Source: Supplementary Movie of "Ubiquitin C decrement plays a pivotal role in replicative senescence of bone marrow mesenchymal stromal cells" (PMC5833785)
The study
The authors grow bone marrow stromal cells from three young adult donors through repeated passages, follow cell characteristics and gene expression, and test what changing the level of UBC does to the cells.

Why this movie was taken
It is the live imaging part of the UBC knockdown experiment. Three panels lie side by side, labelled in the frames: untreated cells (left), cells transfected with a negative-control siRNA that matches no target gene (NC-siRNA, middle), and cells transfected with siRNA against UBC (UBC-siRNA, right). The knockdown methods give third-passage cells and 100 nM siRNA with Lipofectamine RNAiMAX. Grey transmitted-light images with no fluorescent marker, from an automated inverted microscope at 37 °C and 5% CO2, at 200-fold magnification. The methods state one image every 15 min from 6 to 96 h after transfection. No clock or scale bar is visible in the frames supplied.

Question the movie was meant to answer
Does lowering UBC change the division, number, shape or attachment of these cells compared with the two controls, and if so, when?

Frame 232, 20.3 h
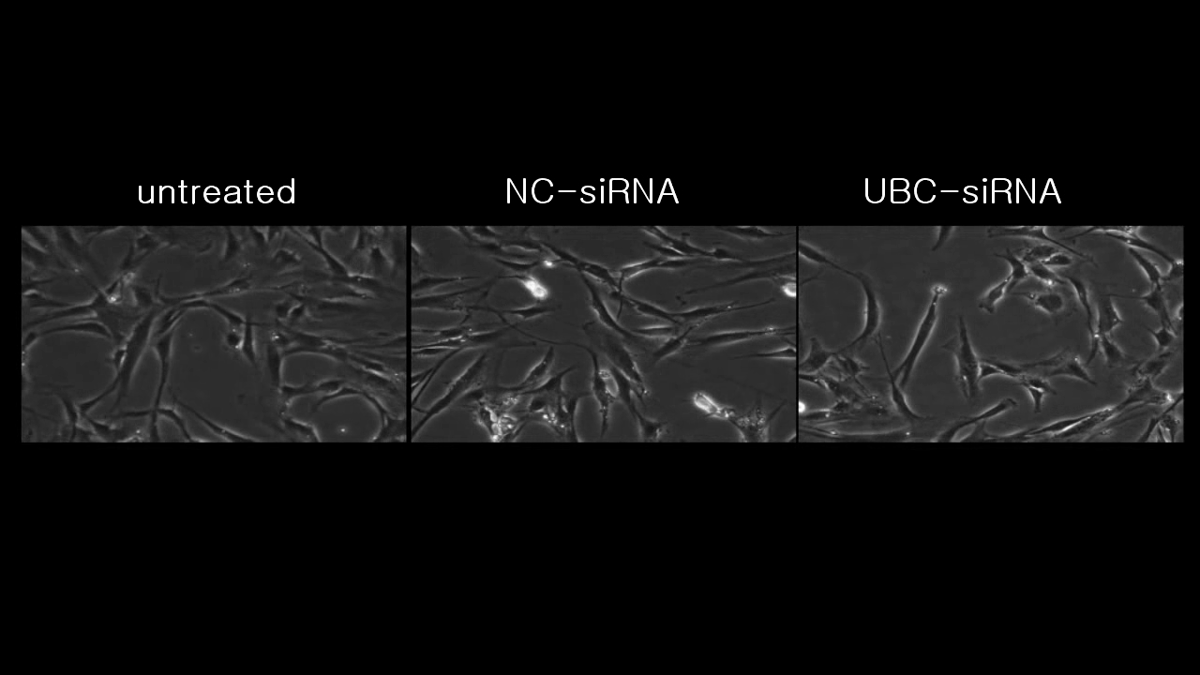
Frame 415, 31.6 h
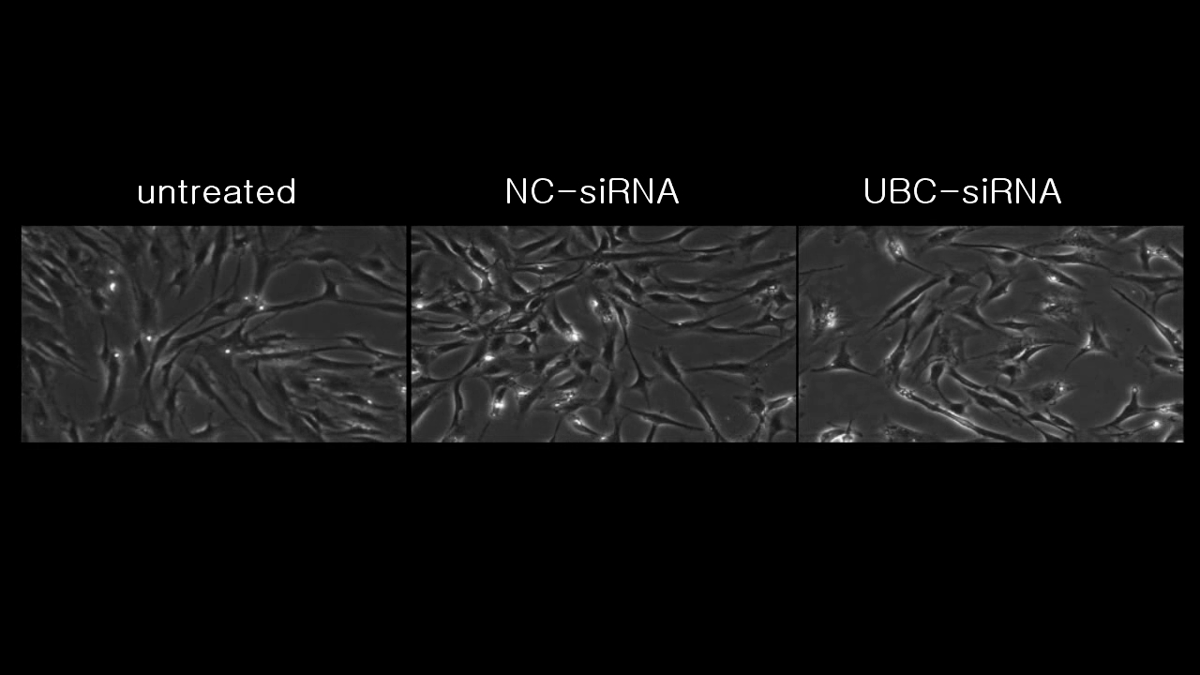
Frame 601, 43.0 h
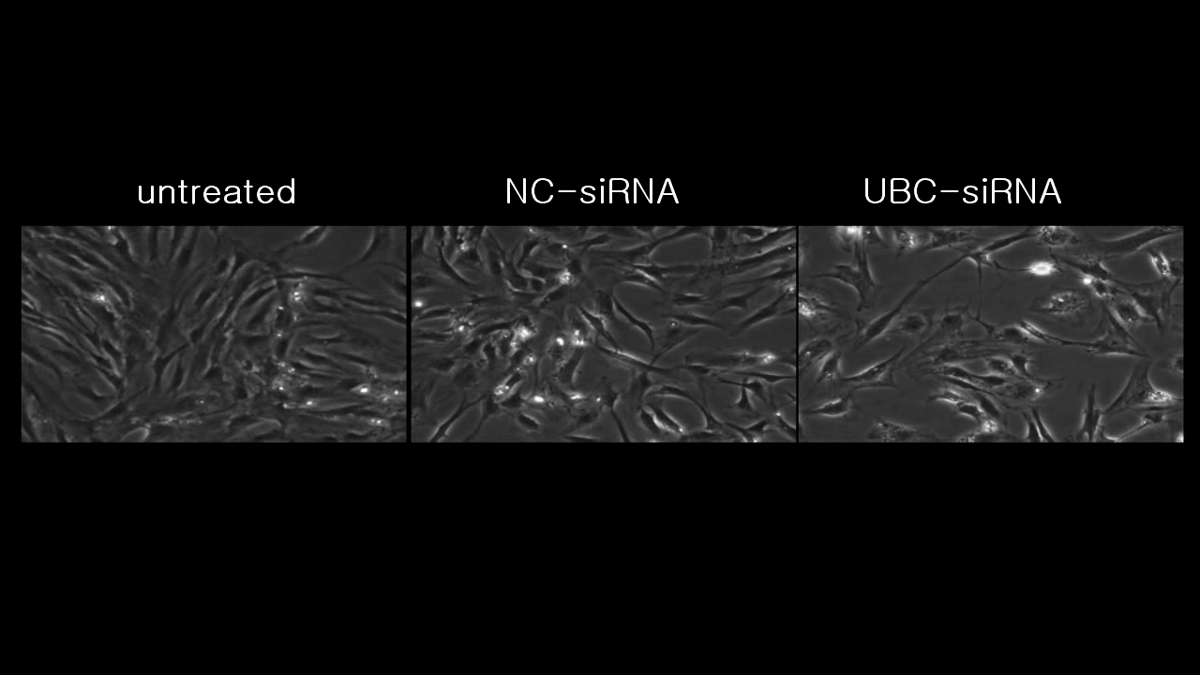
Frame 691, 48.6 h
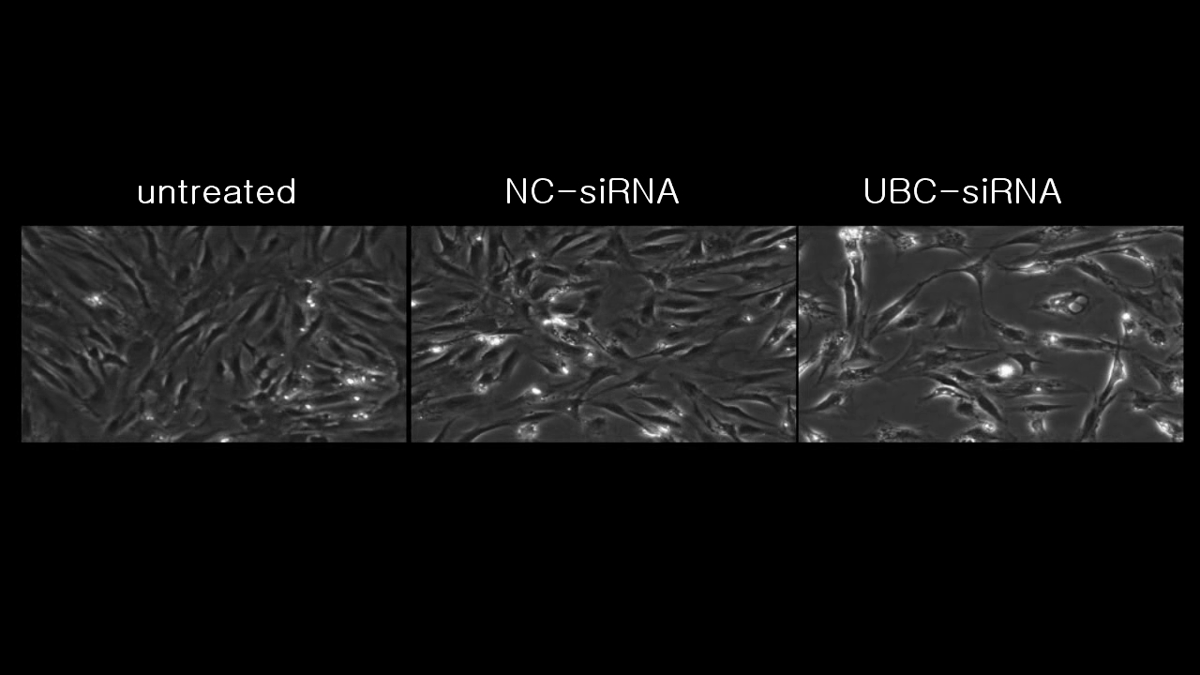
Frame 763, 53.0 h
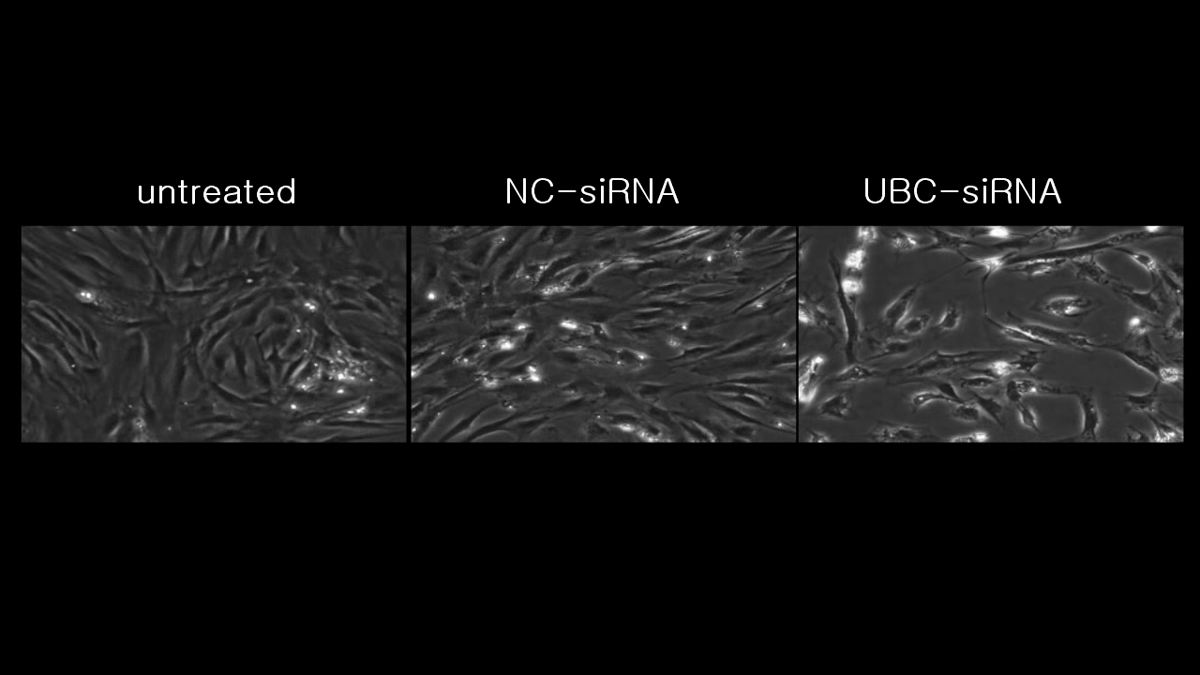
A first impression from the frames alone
Two-stage failure: visible divisions stop about 20 h before widespread loss of spread shape. Seen: UBC-siRNA cells split in two until about 26.5 h, and no later split was recognised. Most cells then stay spread and motile until about 48 h, when narrowing and lasting rounding become common. Background: ubiquitin is needed both for mitotic exit and for turnover of adhesion, trafficking and damaged proteins. Inference: cell-cycle entry may be more sensitive to falling ubiquitin than adhesion or survival, so the collapse could follow passing successive ubiquitin thresholds. Caveats: NC-siRNA divisions also become rare after 31.4 h, there is one field per condition, and open substrate in the UBC-siRNA field removes only crowding as an explanation.

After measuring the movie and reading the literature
Division and movement fade together before rounding
In the single filmed field of UBC-silenced stromal cells, the last clear division is at about 26 hours, crawling slows over roughly the same hours, and rounding builds up gradually from about 36-48 hours; the paper already reports the division stop and the detachment.

Bone marrow stromal cells given siRNA against UBC divide at first, stop, and later round up. The first reader saw divisions end at about 26.5 h while cells stay spread and motile, with shape failing from about 48 h.

What I could not test comes first. There is one field per condition, one UBC-siRNA condition, no rescue and no ubiquitin measurement, so cause and mechanism stay open.

The end of division is seen in this field. Six clear splits occur, the last at about 26.2 h. In a label-hidden reading of shuffled candidates, 0 of 18 later UBC candidates split, and every full-field image from 26.4 to 40.4 h showed none. The comparison with NC-siRNA is weak: 4 then 0 splits in UBC against 11 then 9 in NC gives p=0.26, because NC itself nearly stops after 31.4 h. Untreated cells, 6 then 11, differ (p=0.035). Both controls resume sparsely later. Controls are crowded by then; the UBC field is not.

The 'still motile' part needs correcting. Cells move but slow well before 48 h. Speed within UBC cells falls from 1.83 to 0.95 px per image between 18-23 and 31-36 h, against 1.88 to 1.61 in NC and 1.68 to 1.45 in untreated. Patch matching with bright cells excluded gives ratios of 0.38, 0.73 and 0.62; 8 of 12 UBC blocks slow clearly against 0 and 1 of 12 in controls. Four UBC blocks barely slow, controls also slow, and at 23-27 h flow speeds are still equal, so the slowing follows the last division closely rather than preceding it.

Refractile area rises from about 36-42 h and keeps growing; covered area holds until about 50 h and falls mostly after 70 h. The second stage is a ramp.

I prefer one progressive decline with outputs of different speed. UBC mRNA is lowest by 12 h and flat afterwards, cell-cycle transcripts fall from 24 h, and sub-G1 cells are already raised at 24 h. Successive thresholds remain possible; the dose curves in Fig. 5a are compatible with them, but cell index mixes number with attachment.

The paper says UBC-siRNA cells stopped dividing after 30 h and many detached, citing this movie, and Figs. 4a and 5d plot plateau then decline. Fig. 6 adds nothing on motion. Earlier UBB/UBC knockdown papers report reduced growth and apoptosis in other cells. The main finding is therefore published. What remains is a measured early slowing of movement in one field, which tracked cells in replicate fields with a second siRNA could confirm or remove.

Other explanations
(1) Successive ubiquitin thresholds (the first reader's idea), about 0.2. FOR: the order of events; in Fig. 5a (passage 5) 25 nM gives a flat cell index and 75-100 nM a late fall. AGAINST: cell index mixes number and attachment, movement falls soon after division ends, sub-G1 is up at 24 h, ubiquitin is unmeasured, and order cannot separate threshold from delay. (2) The early stop in this field is chance or a shared division wave, about 0.2. FOR: 4 UBC splits at 18-26.5 h, p=0.26 against NC, and NC itself has 1 split among 18 candidates at 31.5-48 h. AGAINST: untreated continues to 39 h (p=0.035), both controls resume while UBC does not, and the paper's gene and impedance data agree. (3) Crowding as sole cause in UBC: open substrate excludes it; it may explain control lulls. (4) Imaging artefact, about 0.02: repeats removed, stable brightness, two motion measures agree, the detector works in all panels. (5) Off-target siRNA toxicity: not testable in the movie, which shows one UBC-siRNA condition and no rescue.

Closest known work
PMC5833785 (source, opened) is nearest: same movie; states the division stop and detachment and plots plateau then fall. What is left is the measured slowing of movement and the gradual form of rounding. PMC4377628 (opened at passages): UBB/UBC knockdown in H1299 cells reduces growth with more G0/G1 and less S phase; other cells, both genes, no live order. PMC7432825 (opened at passages): UBB+UBC siRNA lowers ubiquitin and, at 48 h, viability in one gastric line through apoptosis but not another; no imaging sequence. PMC3290595 (abstract only): Ubc-null mouse fetal liver cells proliferate less. Ubc-null fibroblasts with premature senescence and delayed cycle are known here only as cited in the source. Three searches on detachment, motility or mitotic exit gave no paper tracking movement after UBC loss; a limited search.

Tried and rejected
First detector list: mostly moving halos, replaced by stricter strips. Raw frame difference: density-dependent, replaced by decorrelation, flow and patch matching. Automatic mitotic duration: contaminated by debris (values 19 in NC, 29 in UBC). Unblinded division tally: replaced as main evidence by the label-hidden count, which weakened it. Crowding as sole UBC cause: rejected. Full motility to 48 h: rejected. A check failed (syntax error), replaced by a check.

